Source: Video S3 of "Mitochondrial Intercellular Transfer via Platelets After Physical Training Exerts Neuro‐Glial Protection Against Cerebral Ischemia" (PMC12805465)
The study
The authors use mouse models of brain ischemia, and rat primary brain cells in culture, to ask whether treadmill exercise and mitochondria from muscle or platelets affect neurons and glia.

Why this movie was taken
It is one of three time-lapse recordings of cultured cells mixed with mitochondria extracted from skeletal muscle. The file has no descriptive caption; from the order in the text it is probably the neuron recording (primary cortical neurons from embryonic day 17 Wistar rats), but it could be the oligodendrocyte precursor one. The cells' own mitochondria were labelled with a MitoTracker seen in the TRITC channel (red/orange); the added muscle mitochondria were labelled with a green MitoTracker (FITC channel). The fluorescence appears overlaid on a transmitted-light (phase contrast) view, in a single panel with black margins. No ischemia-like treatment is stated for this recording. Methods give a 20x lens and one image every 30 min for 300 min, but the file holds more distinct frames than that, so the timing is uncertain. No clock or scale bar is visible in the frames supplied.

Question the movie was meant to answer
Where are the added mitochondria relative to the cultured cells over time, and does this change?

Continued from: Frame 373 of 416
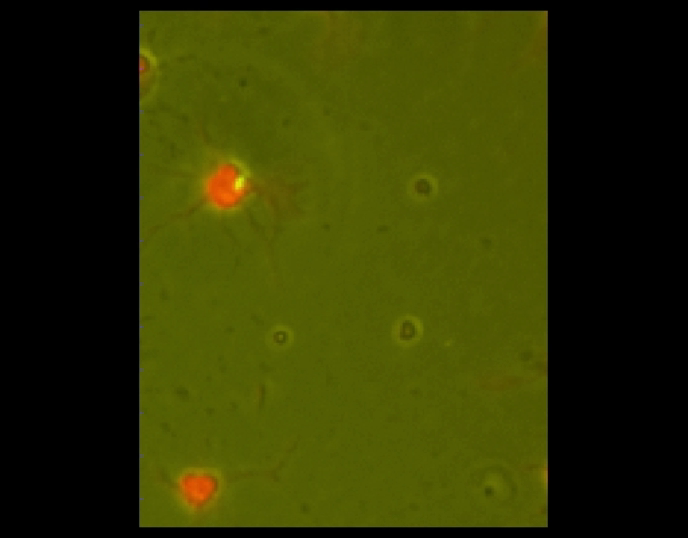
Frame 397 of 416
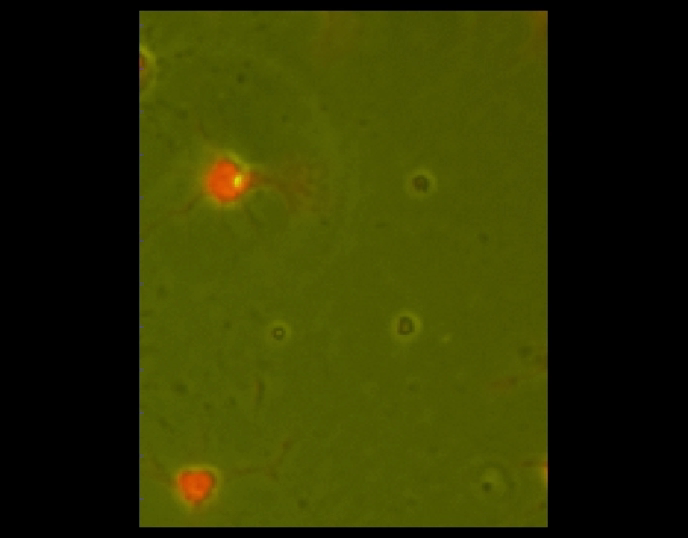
The anchored cell remodels its main process, adding outward advance to the broadening already under way: in the last image step the broad, webbed sheet close to the soma becomes a clearer stalk ending in a fan about half a soma diameter further out. The soma follows only the field drift, and nearby debris is no less sharp than before, so this is real protrusion, probably actin-driven advance of a growth cone or lamella with narrowing behind it. A weak TRITC signal, above the background, reaches into the fan, so host mitochondria or their dye have spread with it. The thin lower branches fade at the same step, probably through retraction or absorption into the advancing sheet.

The donor mitochondrial cluster lengthens briefly along the soma edge, then becomes compact, smaller and level with the process base. TRITC signal now borders its outer side too, so host mitochondria may be shifting into the process base around it. That is compatible with internalisation, but a cluster lying above or below them would look similar.

The flat structure near the field edge shortens, as a retracting margin would. The lopsided cell thickens its branched process and still shows no FITC cluster.

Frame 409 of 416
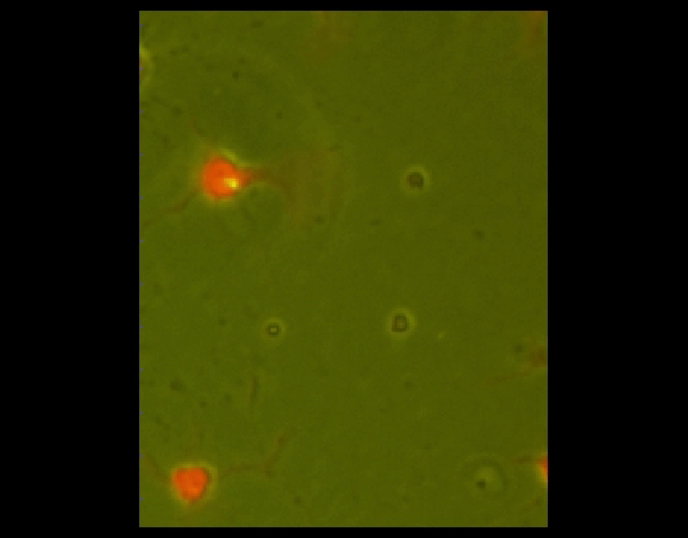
The anchored cell's main process spreads at its tip and takes up more host mitochondria at its base. In one step after an unchanged stretch, the textured fan becomes a broader, smoother, fainter veil; its area grows by about a third and its front advances roughly a quarter of a soma diameter. Actin-driven flattening of a growth cone or lamella would do this, supporting the protrusion seen last time, and debris stays as sharp as before, so focus is an unlikely cause. The soma's TRITC signal now tapers into the stalk, consistent with mitochondria moving toward the growing process, where ATP demand is probably high, or with the soma being pulled into a teardrop.

The donor mitochondrial cluster shifts about an eighth of a soma diameter across the process base, beyond the field drift, and turns from upright to oblique, with a fainter tail pointing into the soma. It remains compact within the TRITC-labelled area. Cytoskeletal transport inside an endocytic compartment is possible, but membrane flow carrying a surface clump would look the same. No FITC signal enters the process, and the lopsided cell still shows no cluster.

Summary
Sparse rat brain cells, neurons or oligodendrocyte precursors, share medium with muscle mitochondria, and adhesion largely decides what stays together. Times are frame numbers: 35 recorded images are each held for 12 frames, and their real interval is uncertain. At frame 1 the labelled cells are rounded, and TRITC mitochondria are often crowded to one side of the soma. Loosely held cells shift, arrive or vanish in single steps (73–97, 169–193, 289–301, 349–373), probably carried by the medium. Two cells stay in view throughout; a third, at the border, leaves only as the field drifts. One receives a FITC donor cluster at its process base by frame 61. The cluster crosses to the other side at 217, reaches the soma edge by 241, lies within the soma outline by 289, and remains compact there at 409. Membrane flow or an endocytic compartment could hold it. This cell's main process is steady until about 205, then broadens into a web (217–385) and pushes out a fan and veil (397–409), probably by actin-driven spreading, while host mitochondria fill more of the soma and enter the process base. The other resident, initially lopsided, has lobed mitochondria by 349, and the faint branched process it had at frame 1 becomes much clearer by 409.

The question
The movie answers partly. Donor mitochondria do change position relative to one cell: a cluster is absent at frame 1, beside its process from 61 to 205, against the soma by 241, and within the soma outline from 289 to 409. Its retention after loose neighbours leave (85, 361) favours real attachment. Entry is not shown, because a single projected view cannot separate a cluster inside the cell from one above or below it, and overlapping FITC and TRITC signals do not show fusion. Other clusters leave, including one near the lopsided cell (37) and one on debris (289). A very faint FITC speck remains for a while where a loose cell had rested (181–241). The second resident shows no attached cluster. One retained cluster cannot give an uptake rate or establish selectivity for living cells.

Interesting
The anchored cell's main process grows about sevenfold in area between 205 and 409, starting as the donor cluster crosses toward the soma. The growth is clear, and debris stays equally sharp, but I have low confidence in a donor effect: the lopsided cell also loses its one-sided mitochondria and strengthens its process without a cluster. Ordinary attachment and polarisation could explain both. Compare cultures without donor mitochondria, then stain for neuronal and oligodendrocyte-lineage markers.

The donor cluster moves from process base to soma in steps (205–289). Rearward membrane flow may deliver it for endocytosis, as actin-dependent, macropinocytosis-like uptake is reported in other cells (PMC4190914); confidence is low to moderate, with one example. Use faster confocal z-stacks, a quencher or protease for surface material, inert beads, and actin or endocytosis inhibitors. MitoTracker dyes can pass from astrocytes to neurons without mitochondria (PMC13030966), so genetically tagged donor mitochondria are needed before any later spread of FITC signal is read as transfer.

Several transient cells retain TRITC signal without taking hold. They may be energised but poorly adherent, or dying with residual dye; confidence in loose attachment is high, in health low. Combine TMRM with annexin V and a membrane-integrity dye, and vary coating and flow.

